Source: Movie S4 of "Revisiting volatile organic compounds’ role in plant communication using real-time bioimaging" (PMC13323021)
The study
The authors grow Arabidopsis in a Petri dish split by a porous divider. Insects eat the "Emitter" plants on one side, and undamaged "Receiver" plants on the other side share only the air. The Col-0 plants lack detectable green leaf volatiles. The authors test whether Receivers still respond, using fluorescent reporters.

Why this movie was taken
It is part of the calcium imaging of Receivers. A single panel shows a leaf of an undamaged Receiver expressing the cytosolic calcium sensor GCaMP3 (brighter when calcium rises), in false colour; no colour key is given, but black to purple to orange to yellow presumably runs from low to high. Out of view, wild-type Emitters are exposed to diamondback moth larvae (typically six); by the methods, the first frame precedes adding the insects. Stereomicroscope time-lapse, 8 frames; the frame interval is not stated, though the matching figure spans 0 to 90 min. The caption gives the scale bar as 5 mm, but the matching figure says 1 mm, so the scale is unsure.

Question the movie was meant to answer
Does calcium change in an undamaged leaf when neighbouring plants are exposed to insects, and if so when and where?

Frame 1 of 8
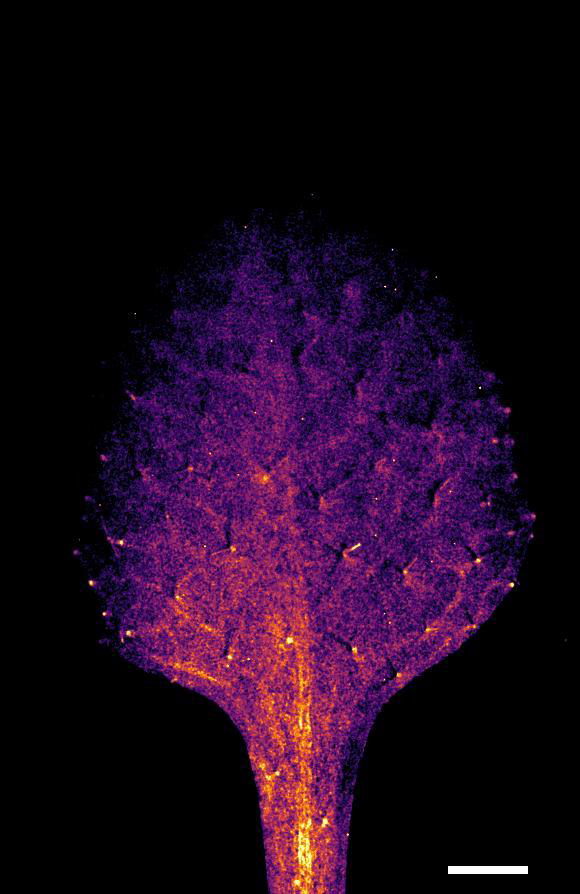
This undamaged Arabidopsis leaf appears to be at rest, with its cells holding cytosolic calcium low by pumping the ion out across the plasma membrane and into the vacuole and ER. When channels open, calcium floods in, binds the calmodulin part of GCaMP3 and brightens it. In other work, wounding or glutamate drives such rises along the veins, and exposure to green leaf volatiles raises calcium in intact leaves, with volatiles thought to enter mainly through stomata. Here the Receiver shares only air with its neighbours, and Col-0 Emitters lack detectable green leaf volatiles, so any response would have to come from other airborne cues.

By the methods, the insects have not yet been added, making this the baseline. The blade's epidermis and mesophyll give a weak signal that fades toward the tip, while the petiole and the midrib's vascular strands are strongest, with fainter side veins near the blade base. Trichomes stand out as bright points and stalks across the blade and margin. GCaMP3 reports through intensity alone, so this gradient may reflect sensor abundance, tissue thickness or focus as much as calcium. One frame cannot separate these; a response must appear as change from this pattern.

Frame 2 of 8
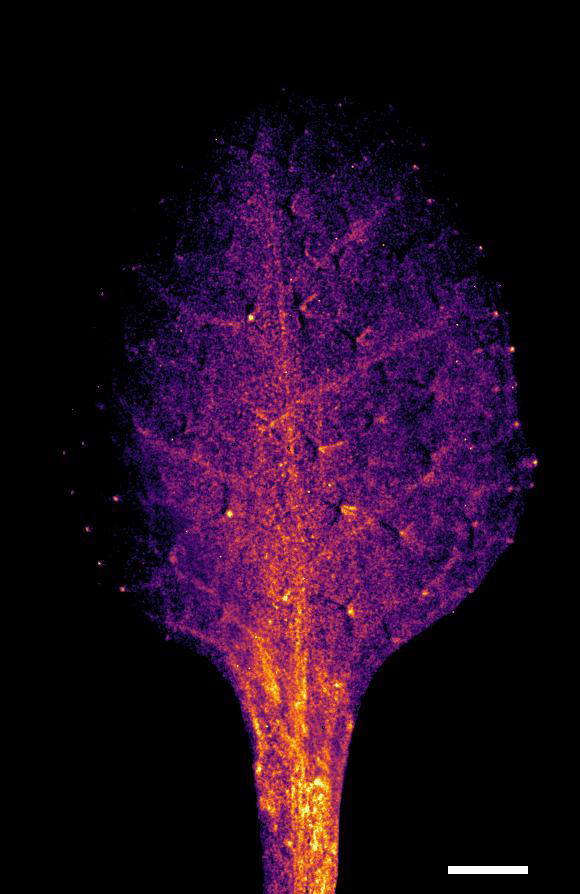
Cells in the petiole and the narrow base of the blade appear to raise cytosolic calcium as the leaf changes posture. GCaMP3 brightens by about a fifth over the petiole, and one flank that was dim at baseline gains well over half. The bright patches lie largely outside the central vascular strand, so epidermal or cortical cells are probably opening calcium channels. A small petiole landmark, probably a trichome, keeps its place between the two edges, so the petiole has not simply rolled to show another face. Handling when the insects were added could be the trigger, since gentle touch alone raises leaf calcium in other work (PMC10511701).

Arabidopsis lacks a pulvinus, so such leaf movements usually come from unequal cell expansion in the petiole and midrib. Trichomes across the blade move together toward the tip and spread apart only slightly, which fits tilting better than lamina growth. The distal blade and its midrib become visible, partly through that change of angle or focus. The lower blade beside the midrib hardly brightens and its basal flanks dim, so no front has yet spread through the blade.

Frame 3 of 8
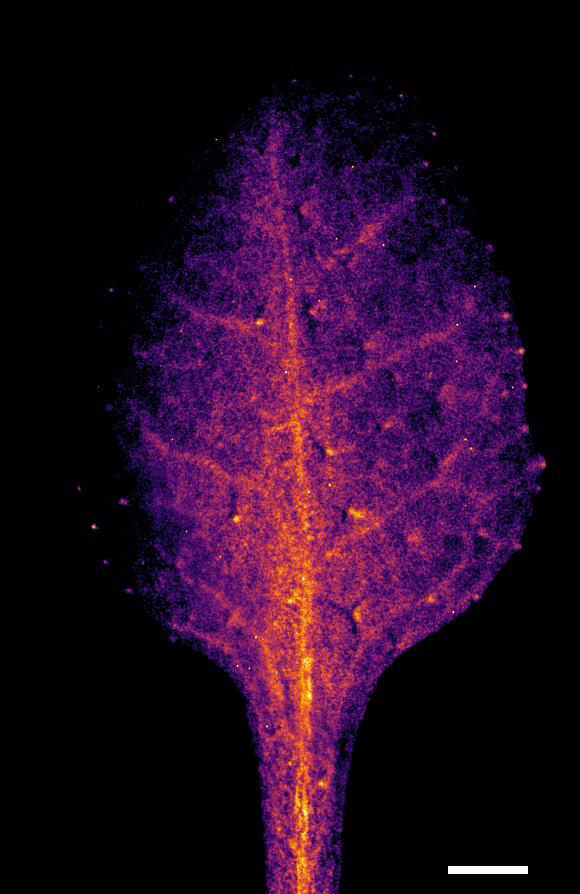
The calcium signal shifts from the petiole into the blade. The petiole's bright outer patches fade, and its GCaMP3 signal falls by about a third, to below its baseline level, while its width and landmarks hardly change. Those epidermal or cortical cells probably cleared a brief calcium rise with their pumps.

Over the same interval the blade brightens: the middle gains about a sixth and the distal part about a fifth. The gain is strongest along the midrib, now a continuous strand nearly to the tip, with weaker gains in the side veins and adjoining lamina. Vascular cells may therefore be raising calcium next. In other work wound signals run along veins as amino acids carried in the xylem open glutamate receptor-like channels (PMC9586480), but this leaf is unwounded, so that route is only a guess here.

The order, petiole first and then midrib and blade, would fit a response spreading toward the tip. It would also fit two separate responses, because no moving front was caught between the frames. Sharper focus on the veins could add to the midrib's gain, but would hardly brighten the broad lamina between them.

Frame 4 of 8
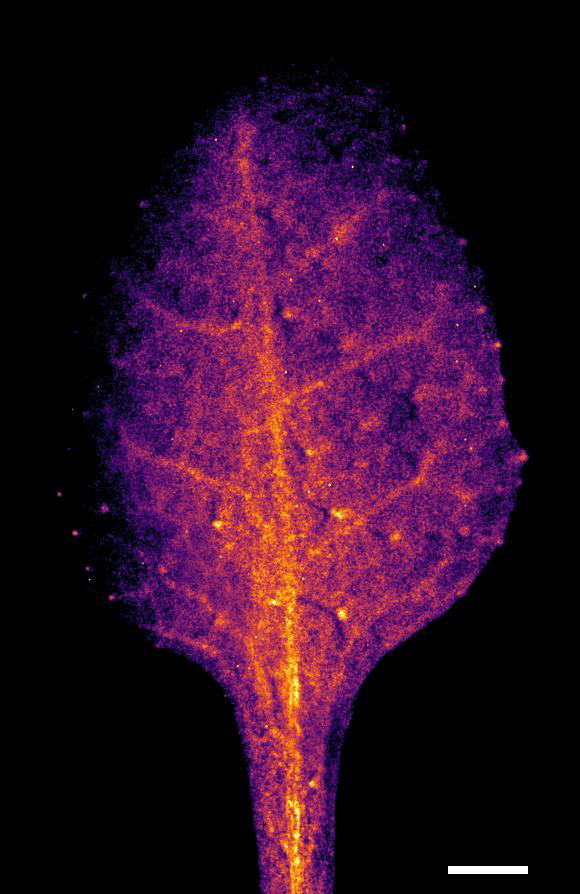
Calcium appears to rise across the whole blade, because GCaMP3 brightens in midrib, side veins and the lamina between them together. The middle of the blade gains about a fifth over the previous frame and stands about 60% above baseline; the distal blade gains about a quarter, and the petiole only about a tenth. Trichome bases brighten along with the tissue around them. A change in lamp or camera gain would raise all parts by the same proportion, so it does not explain this pattern alone.

The blade swings sideways about its petiole without obvious growth, but brightening on both sides of the midrib is hard to explain by tilt, and slight blurring should not brighten broad lamina. A diffuse rise would fit volatiles entering through many stomata and reaching the mesophyll, as green leaf volatiles do in other work (PMC10582025). It could also continue the rise that began in the petiole and midrib. The blue excitation light is another possible cause, since phototropins raise leaf calcium (PMC4915525). No sharp front is visible; a wave lasting minutes could pass between frames unseen.

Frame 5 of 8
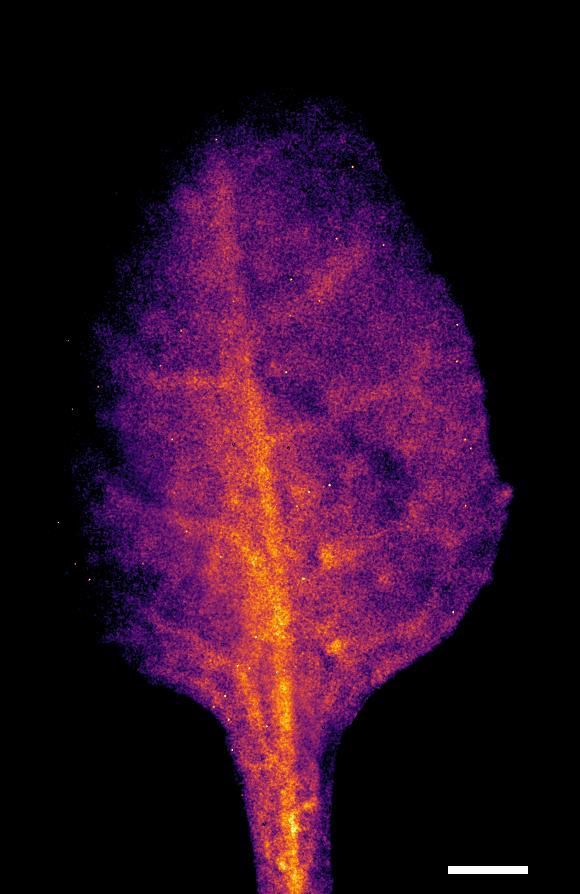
The blade holds its raised calcium signal while the leaf changes posture again. Average GCaMP3 brightness over the leaf is almost unchanged and the middle of the blade stays about half above baseline, so the diffuse rise outlasts one frame interval. Its distribution shifts: the lower lamina flanks dim, while the midrib stays strong and the distal blade holds or gains slightly. Proximal cells may be starting to pump calcium out while distal cells remain active, but that difference is small.

Trichomes and side-vein junctions shift toward the petiole, with the mid-blade moving farther than the base, so the lower blade looks foreshortened. Shrinkage by water loss is unlikely because the blade shows no wilting. Unequal growth or turgor across the petiole probably tilts it up or down, perhaps as part of a daily leaf-movement rhythm, although the direction is not resolvable here.

Trichome bases and side veins blur as the blade leaves focus, so their lower peaks cannot be read as calcium falling, and the midrib's broader outline is probably blur rather than spread into mesophyll. Blur redistributes light more than it removes it, so the sustained brightness of the broad lamina is the safer evidence.

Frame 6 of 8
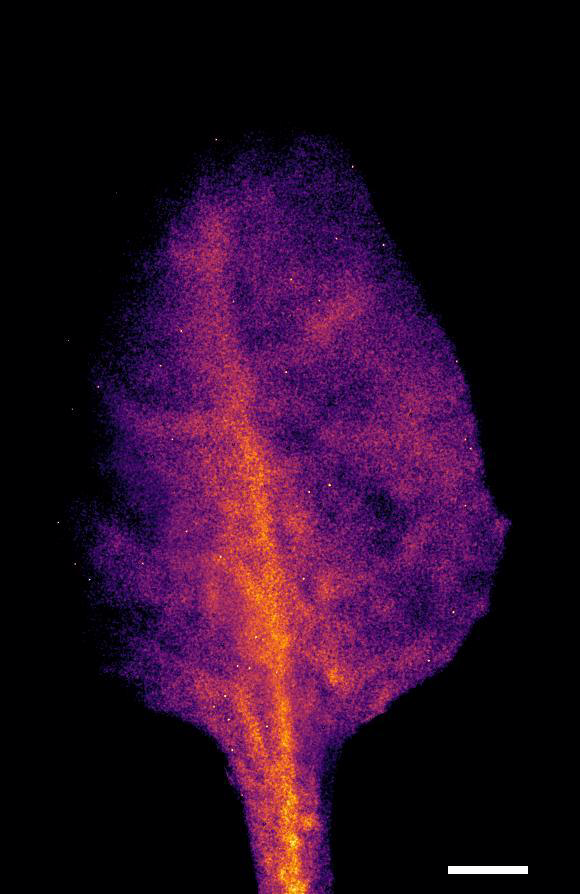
The leaf keeps tilting the same way, and the calcium rise begins to subside from the lower and middle blade. GCaMP3 falls by about a tenth there, still well above baseline in the middle, while the distal blade nearly holds and the tip region gains slightly. Proximal cells may be returning calcium to the vacuole and cell exterior first. Defocus also blurs the veins and trichome bases, but in a blade tilting about its base it should affect the tip most, so it does not readily explain this order. The petiole's central strand stays bright without a clear surge, and no front leaves it.

Trichome bases and side veins again shift toward the petiole, least in the petiole and most in the upper blade. The distal half moves almost as one piece, so the bending probably lies in the petiole and lower midrib, where unequal expansion of the two faces would tilt the blade. Two successive shifts in one direction fit a plant-driven movement better than a single disturbance from handling. Daily rhythm is one cause; ethylene also lifts Arabidopsis petioles in other work, and touch does so through leaf calcium signals (PMC10511701), but nothing here ties the movement to the neighbours.

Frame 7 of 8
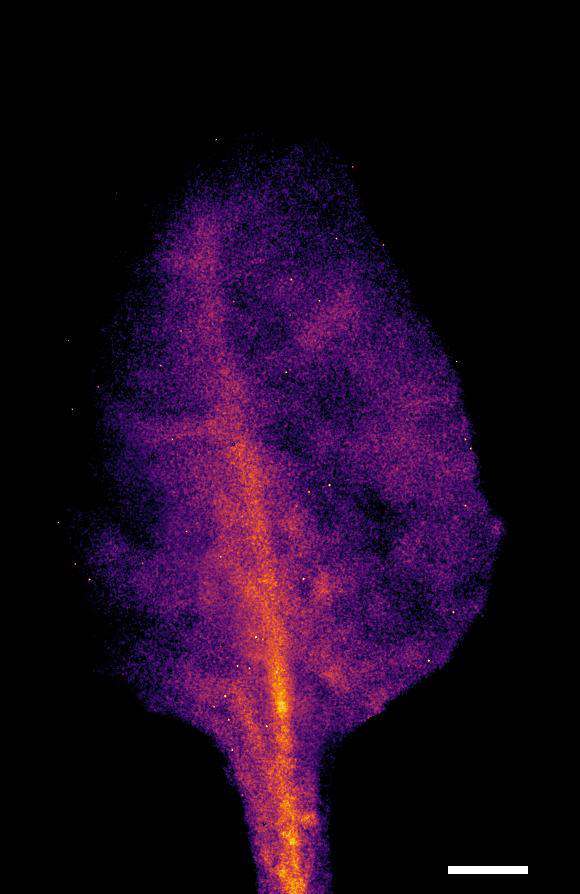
The blade's calcium signal now falls throughout, ending the raised period. GCaMP3 drops by about a fifth to a quarter on both sides of the midrib and toward the tip, bringing the middle of the blade close to its baseline level. Its cells are probably returning calcium to the vacuole and cell exterior, although further defocus or sensor bleaching could contribute. Uniform bleaching or dimmer excitation alone is unlikely, because the petiole loses only about a tenth.

One site runs the other way. Where blade meets petiole, the midrib brightens by about a sixth as the tissue beside it dims. The strand does not become narrower, so sharper focus is not an obvious explanation, and vascular cells there may be raising calcium locally. The same stretch stood out at frame 3, so it may also hold more sensor or lie closer to the surface. No front leaves it.

The blade swings slightly sideways, most at the tip and hardly in the petiole, with less shift toward the petiole than before. Unequal growth or turgor across the leaf base probably continues, but the tilting seems to have slowed.

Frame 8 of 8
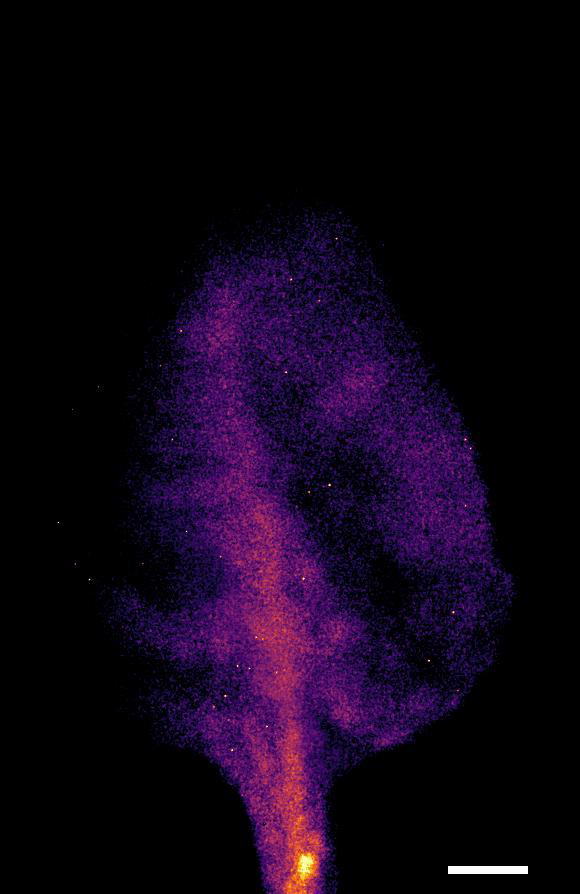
The leaf keeps tilting about its base, and its blade signal ends below baseline over most of the lower and middle blade. Vein landmarks move toward the petiole, about three times farther in the upper blade than in the petiole, so unequal expansion or turgor near the leaf base probably continues; my suggestion that tilting had slowed was premature.

GCaMP3 dims and blurs along the midrib and lamina, and the bright vascular stretch where blade meets petiole fades. Falling calcium, defocus and bleaching could all contribute. A signal below the starting level says more for the last two than for calcium alone.

A short stretch of the petiole's vascular strand, bright in several earlier frames, gains about a third and becomes the brightest site while the tissue around it dims. It grows no narrower, so coming into focus does not clearly explain it; a local vascular calcium rise is possible, as is the tilted strand being viewed more end-on. No continuous front links it to the junction stretch.

Across the series, a petiole rise at frame 2, then a blade-wide rise at frames 4 and 5, is the best candidate response. Without a calcium-insensitive reference or unexposed leaf, these frames cannot tie it to the neighbours.

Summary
Leaf cells keep cytosolic calcium low with pumps. When channels open, calcium enters and GCaMP3 brightens. No times are shown; if eight frames evenly span 90 minutes, they fall about 13 minutes apart.

At baseline (frame 1), signal was strongest in the petiole and midrib and faded toward the tip. By frame 2 (about 13 minutes) the leaf had changed posture and the petiole brightened by about a fifth, mostly in patches outside its central strand. By frame 3 (about 26 minutes) the petiole had fallen below baseline while the midrib and blade brightened. At frame 4 (about 39 minutes) the whole blade rose, to about 60% above baseline in its middle, and at frame 5 (about 51 minutes) it held. The lower and middle blade then declined first (frame 6), followed by the whole blade (frame 7), which ended below baseline over most of its lower and middle parts (frame 8). Short stretches of vascular strand, at the blade base in frame 7 and in the petiole in frame 8, brightened as the rest dimmed. From frame 5 the leaf also tilted about its base and lost focus, so the late fall is less certain than the rise.

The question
The movie gives a probable yes for a calcium change, but not for its cause. GCaMP3 rises first in the petiole (frame 2), then along the midrib (frame 3), then across the blade (frames 4 and 5), with the distal blade holding longest (frame 6). The petiole did not roll between frames 1 and 3, and blur should not brighten broad lamina, so movement and focus alone are poor explanations for the rise. This base-to-tip order resembles the study's companion movie of a Receiver near armyworm-damaged Emitters, where the petiole and blade base flare before the blade brightens and the caption describes an increase extending toward the tip. No continuous front is resolved at this frame spacing, so spread and separate responses cannot be told apart. Handling, excitation light and sensor bleaching remain alternatives. With no unexposed leaf, calcium-insensitive reference or view of the Emitters, this movie cannot show that the neighbours caused the change.

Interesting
First, the leaf reverses its movement: the blade looks longer from frame 1 to 2, largely holds its length to frame 5, then foreshortens through frame 8. The petiole and lower blade foreshorten from frame 5. This could be a daily rhythm, recovery from handling or ethylene-driven petiole bending; touch-induced leaf lifting is preceded by leaf calcium signals in other work (PMC10511701). I am confident of the reversal, not its cause. Side-view imaging of exposed and unexposed leaves, including ethylene-insensitive and clock mutants, would test it.

Second, a petiole spot that is bright in several frames gains about a third in frame 8 as the blade dims. It does not sharpen, so it could be a local vascular calcium rise, or a strand viewed more end-on. My confidence in calcium is low to moderate. A ratiometric sensor with focal stacks would separate these.

Third, the petiole's response starts and ends before the blade's. In other work, a green leaf volatile released near the tip raised calcium at the tip first (PMC10582025), so a petiole-first order may mean a different cue, a different point of entry, or touch during handling. My confidence in the order is moderate. Faster imaging of restrained leaves, with insect-free Emitters handled the same way, would test this.

